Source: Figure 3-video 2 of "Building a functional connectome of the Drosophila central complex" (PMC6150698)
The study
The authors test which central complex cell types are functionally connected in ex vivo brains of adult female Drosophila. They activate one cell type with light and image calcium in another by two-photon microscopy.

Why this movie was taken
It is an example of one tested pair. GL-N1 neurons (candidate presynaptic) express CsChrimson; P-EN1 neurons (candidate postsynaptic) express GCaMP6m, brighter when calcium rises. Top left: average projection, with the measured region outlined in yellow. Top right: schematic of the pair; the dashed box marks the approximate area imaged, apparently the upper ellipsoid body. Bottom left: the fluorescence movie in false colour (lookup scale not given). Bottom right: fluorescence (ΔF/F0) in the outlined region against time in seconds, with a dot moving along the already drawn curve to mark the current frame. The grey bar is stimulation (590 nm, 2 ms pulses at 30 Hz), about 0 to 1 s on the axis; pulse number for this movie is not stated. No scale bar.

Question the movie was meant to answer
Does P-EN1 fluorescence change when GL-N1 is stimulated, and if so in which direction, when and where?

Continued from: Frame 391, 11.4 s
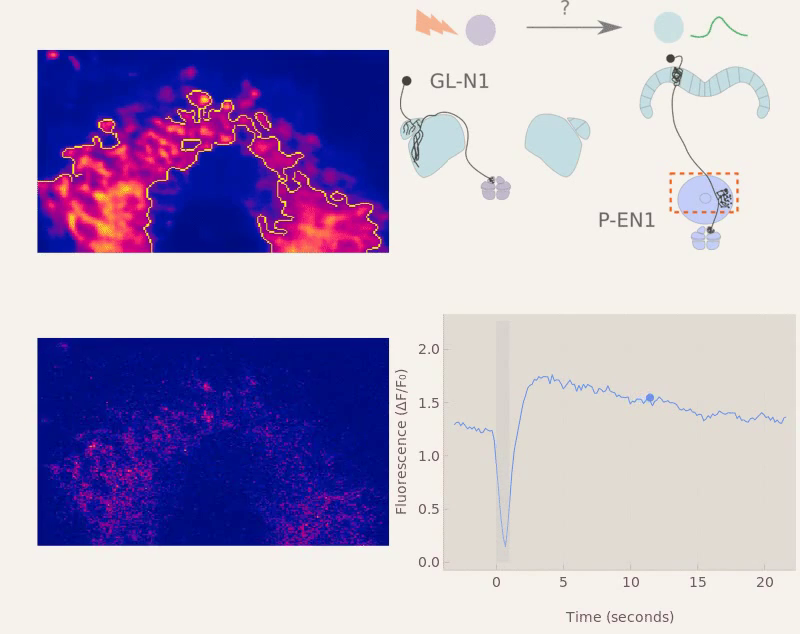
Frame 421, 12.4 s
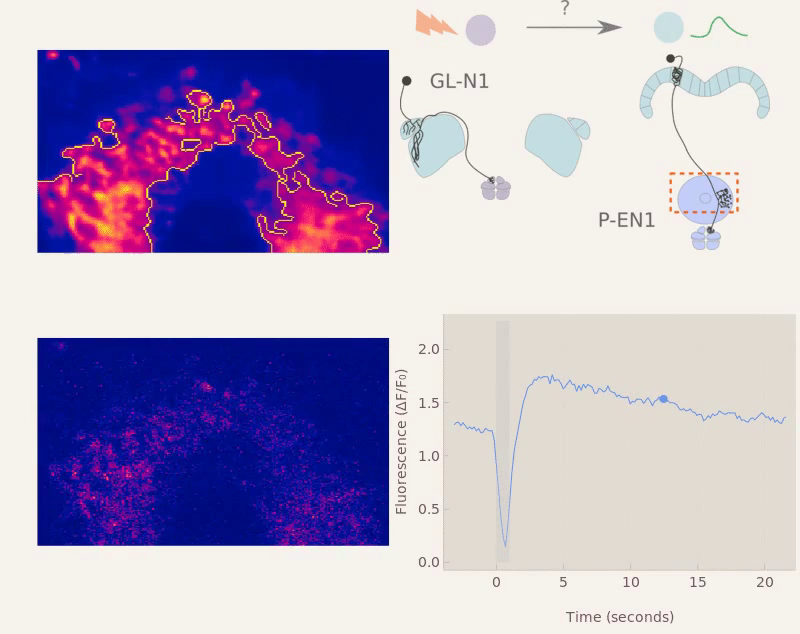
P-EN1 neurons stay in their raised calcium state, with no change beyond noise: the marker dips to about 1.47 ΔF/F0 near 11.7 s, recovers at once and ends near 1.53. By the conventional definition, that remains about 12% above the fluorescence just before the light.

Calcium has now held roughly level since 9.7 s, when the marker stood near 1.55, whereas the earlier decline would have removed about 0.08. This makes a real pause somewhat more likely than I allowed, though the difference is only slightly larger than the jitter. Steady bleaching alone would not be expected to pause, so uneven easing of P-EN1 firing probably contributes, perhaps with small spontaneous fluctuations shared across the population. The drawn curve ahead soon falls again, so this is unlikely to be a new stable state.

Both flanks and the arch keep their layout, with the crest spot still in place and no bump forming.

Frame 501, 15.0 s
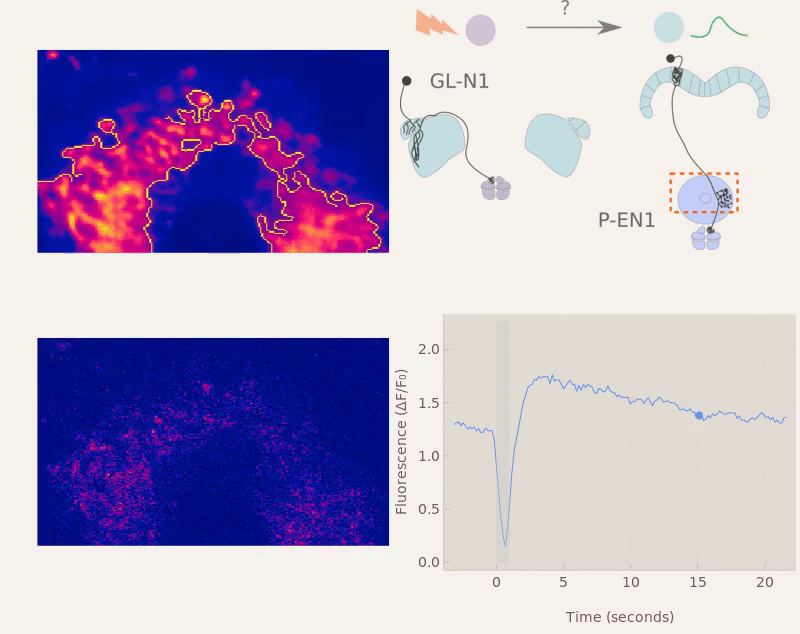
P-EN1 neurons resume losing their excess calcium, so the level stretch was only a pause. The marker slips from 1.53 to about 1.50 ΔF/F0 by 13.3 s, holds near 1.44 from 13.7 to 14.6 s, and ends near 1.38. About a quarter of the peak overshoot remains; by the conventional definition, fluorescence is roughly 6% above the level just before the light.

This fall, nearly 0.06 per second, is about twice the earlier rate, but averaged with the pause since 9.7 s it is again close to 0.03. The simplest reading is one slow return of P-EN1 firing toward rest, with small shared fluctuations on top. Bleaching alone should slow rather than quicken, although it may contribute and could hide some remaining excess activity.

Both flanks become slightly dimmer while the arch keeps its layout and the crest spot stays in place, so the easing is probably population-wide, with no bump emerging.

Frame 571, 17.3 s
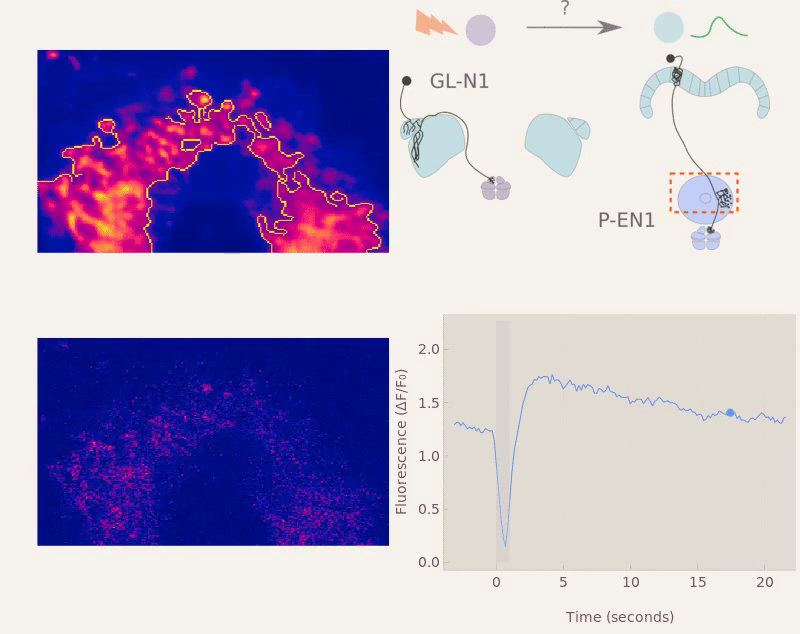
P-EN1 neurons stop losing calcium and settle slightly above rest, so most of the slow relaxation after GL-N1 drive is probably over. The marker dips from 1.38 to about 1.34 ΔF/F0 near 15.5 s, climbs back over roughly a second to about 1.43 at 16.7 s, and ends near 1.41. About a third of the peak overshoot remains above the value just before the light, but the difference from the earliest baseline (about 1.31) is only about 0.1, so any excess firing is now small.

All sectors share the dip and the partial return, and the crest no longer differs from the flanks relative to rest. The swing therefore probably reflects activity shared across the population or a small common drift, not one arc.

At 0.03 per second, the earlier decline would have removed about 0.07. Steady bleaching at that rate is therefore unlikely to explain much of the fall, which fits better with an easing of P-EN1 firing. This could still be another pause, as at 9.7 to 12.4 s.

Both flanks and the arch keep their layout, and the crest spot flickers in place without spreading, so no bump forms.

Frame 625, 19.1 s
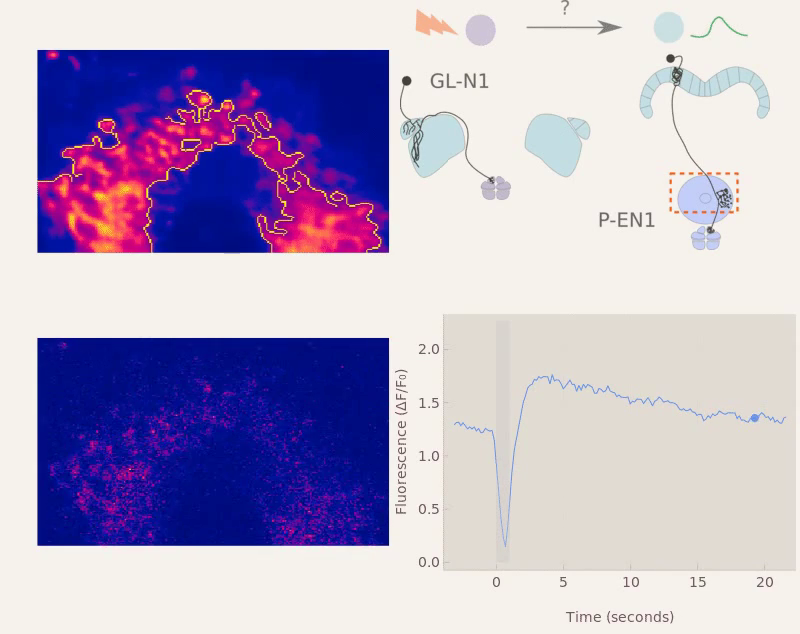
P-EN1 neurons are now close to rest, and their calcium drifts slightly rather than falling steadily. The marker holds near 1.41 ΔF/F0 until 17.9 s, slips to about 1.32 by 18.8 s and recovers to 1.36. The low point matches the dip near 15.5 s and almost touches the earliest baseline (about 1.31), so any remaining excess firing is no larger than these fluctuations.

The dip develops over several frames instead of jumping between neighbours, so it may be a small change in activity shared across the population, although slight focus drift could look the same. With the level near 1.32-1.41 since about 15 s, the case strengthens that the slow after-effect of GL-N1 drive has largely worn off. Whether calcium has fully returned to rest cannot be settled, because bleaching would lower the resting level itself.

Both flanks and the arch keep their layout, with the crest spot in place and no bump forming.

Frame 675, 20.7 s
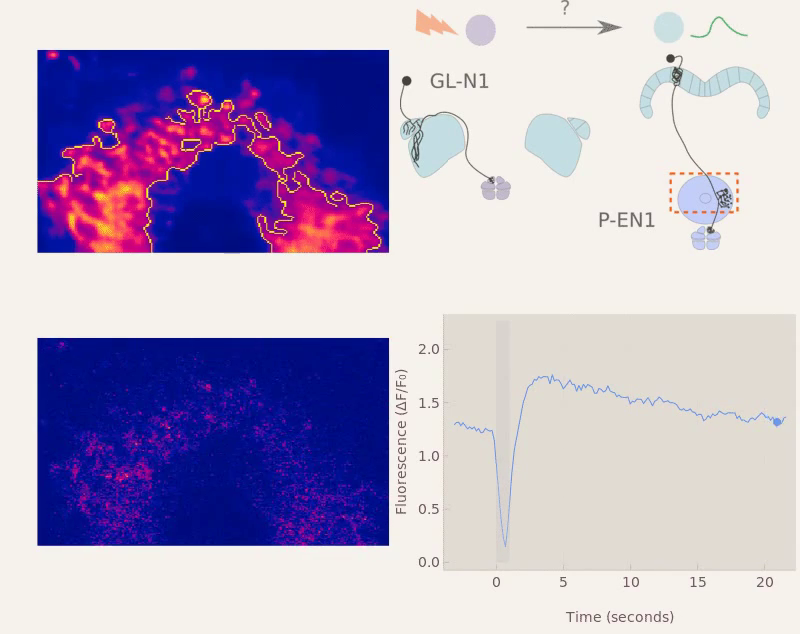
P-EN1 neurons stay close to rest, with only a small swing in calcium: the marker rises from about 1.34 to 1.41 ΔF/F0 by 19.9 s, then slips back to 1.32. The swing is no larger than the dips near 15.5 and 18.8 s, so it probably reflects shared background activity or slight focus drift rather than a new response to GL-N1.

Since about 15 s the signal has fallen by less than 0.01 per second on average, slower than the sag before the light. That sag was therefore probably not steady bleaching; P-EN1 cells or the sensor may still have been settling after imaging began.

For this pair, P-EN1 calcium falls during GL-N1 drive, overshoots after release, and takes roughly 15 s to approach rest. This supports net inhibition, but not whether it is direct. Both flanks and the arch keep their layout, with no bump.

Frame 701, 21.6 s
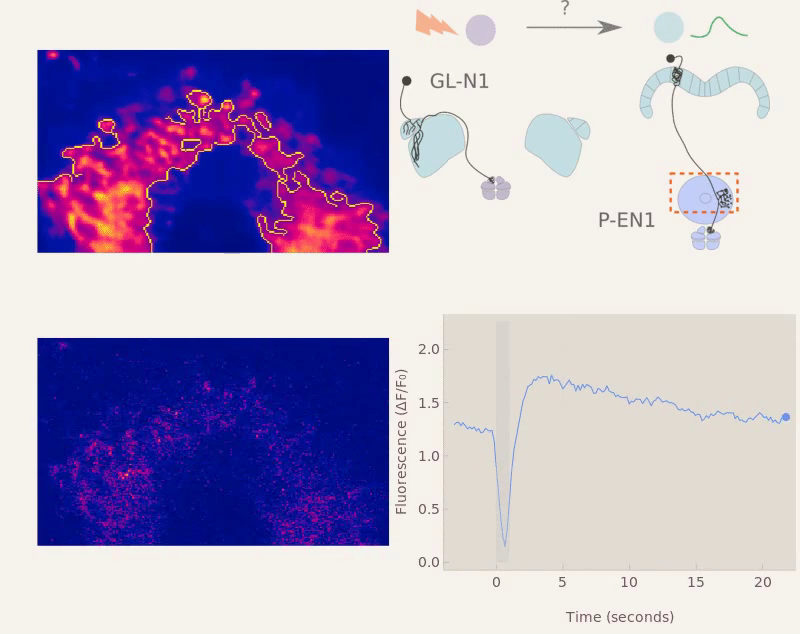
P-EN1 neurons end the recording close to rest, with no change beyond the small swings already seen: the marker stays near 1.31-1.32 ΔF/F0 until about 21.3 s, then edges up to 1.36. By the conventional definition, that is about 5% above the fluorescence just before the light, but only about 2% above the earliest baseline. A small residual excess of firing and ordinary baseline wander are therefore equally possible.

Both flanks and the arch keep their layout. A few specks beside the canal and at the crest brighten in places where they appeared before, so they are probably fixed arbor elements rather than a forming bump.

The trace stops before a stable level is established, and it follows one stimulus period. Repeated stimulation, with controls lacking CsChrimson, would show whether the overshoot reliably follows release from GL-N1. Blocking inhibitory receptors would test the inhibition itself.

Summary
P-EN1 neurons carry signals from the protocerebral bridge to the ellipsoid body and noduli. GL-N1 neurons send output to nodulus 1 (PMC6283239), and the connectome shows them as input to P-EN neurons there (PMC9477501), outside this field. Before light, P-EN1 ellipsoid body arbors hold a nearly steady GCaMP6m signal (about 1.2-1.3 ΔF/F0), consistent with ongoing activity. When CsChrimson drives GL-N1, P-EN1 calcium falls within a few frames to about 0.15 at 0.8 s, half the resting fluorescence. GL-N1 probably stops or slows P-EN1 firing, so pumps clear calcium faster than it enters.

Calcium turns upward near the end of stimulation, reaches rest on average by about 1.8 s, overshoots to about 1.75 near 4 s, then declines unevenly, staying near 1.3-1.4 from about 15 s to the end. The overshoot outlasts GCaMP6m decay, so raised firing probably persists for seconds. The fall is shared by every sector, but recovery is staggered: one flank is back at rest by 1.5 s, the other by about 1.8 s, the crest and a shoulder only near 2.2 s. The difference largely fades by 3 s, and no narrow heading bump forms.

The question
Yes: P-EN1 fluorescence falls when GL-N1 is stimulated, then rises above rest afterwards. The movie answers direction and timing clearly for this one trace: the fall starts at light onset (0.1 s), deepens through 0.5 and 0.6 s, reverses by 1.1 s, and becomes an overshoot by 2.3 s that is still evident at 5.8 and 12.4 s.

It answers location partly. Suppression spans the imaged upper ellipsoid body to a similar depth in all sectors, while release runs from the flanks to the crest over about 0.7 s. Individual cells and the noduli are not resolved. The result supports net inhibition, in line with other work that regards nodulus input neurons as likely inhibitory (PMC9477501). It does not show whether the connection is direct, which transmitter acts, or whether the response repeats; no CsChrimson-negative control is shown.

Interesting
1. P-EN1 calcium overshoots rest by about 20-25% and takes over ten seconds to relax. P-EN neurons often fire rebound spikes after hyperpolarizing pulses (PMC5440168), which could start the overshoot. Reduced pump or potassium currents, recurrent excitation, or loss of tonic GL-N1 inhibition could sustain it. I am confident of the overshoot in this trace, but not of its cause. Hyperpolarizing P-EN1 directly, and recording GL-N1 after stimulation, would help separate these.

2. P-EN1 calcium can fall by half, so these neurons are probably tonically active even in an isolated brain; in standing flies they fire at about 4 Hz (PMC5440168). I am fairly sure calcium entry is ongoing, less sure it comes from spikes. Patch recording, with tetrodotoxin and synaptic blockers, would test this and whether the drive is intrinsic.

3. P-EN1 arbors dim together but recover in sequence. The uniform fall does not show what GL-N1 does in a behaving fly: if both sides are driven here, it is what inhibition of both P-EN sets would give, whereas inhibiting one side alone might bias the heading bump toward rotation. The staggered recovery may reflect ring partners restarting one arc first. I am confident of the delay in this trace, not of its origin. Activating one side's GL-N1 while imaging both noduli and single P-EN1 cells, over repeated trials, would test both.

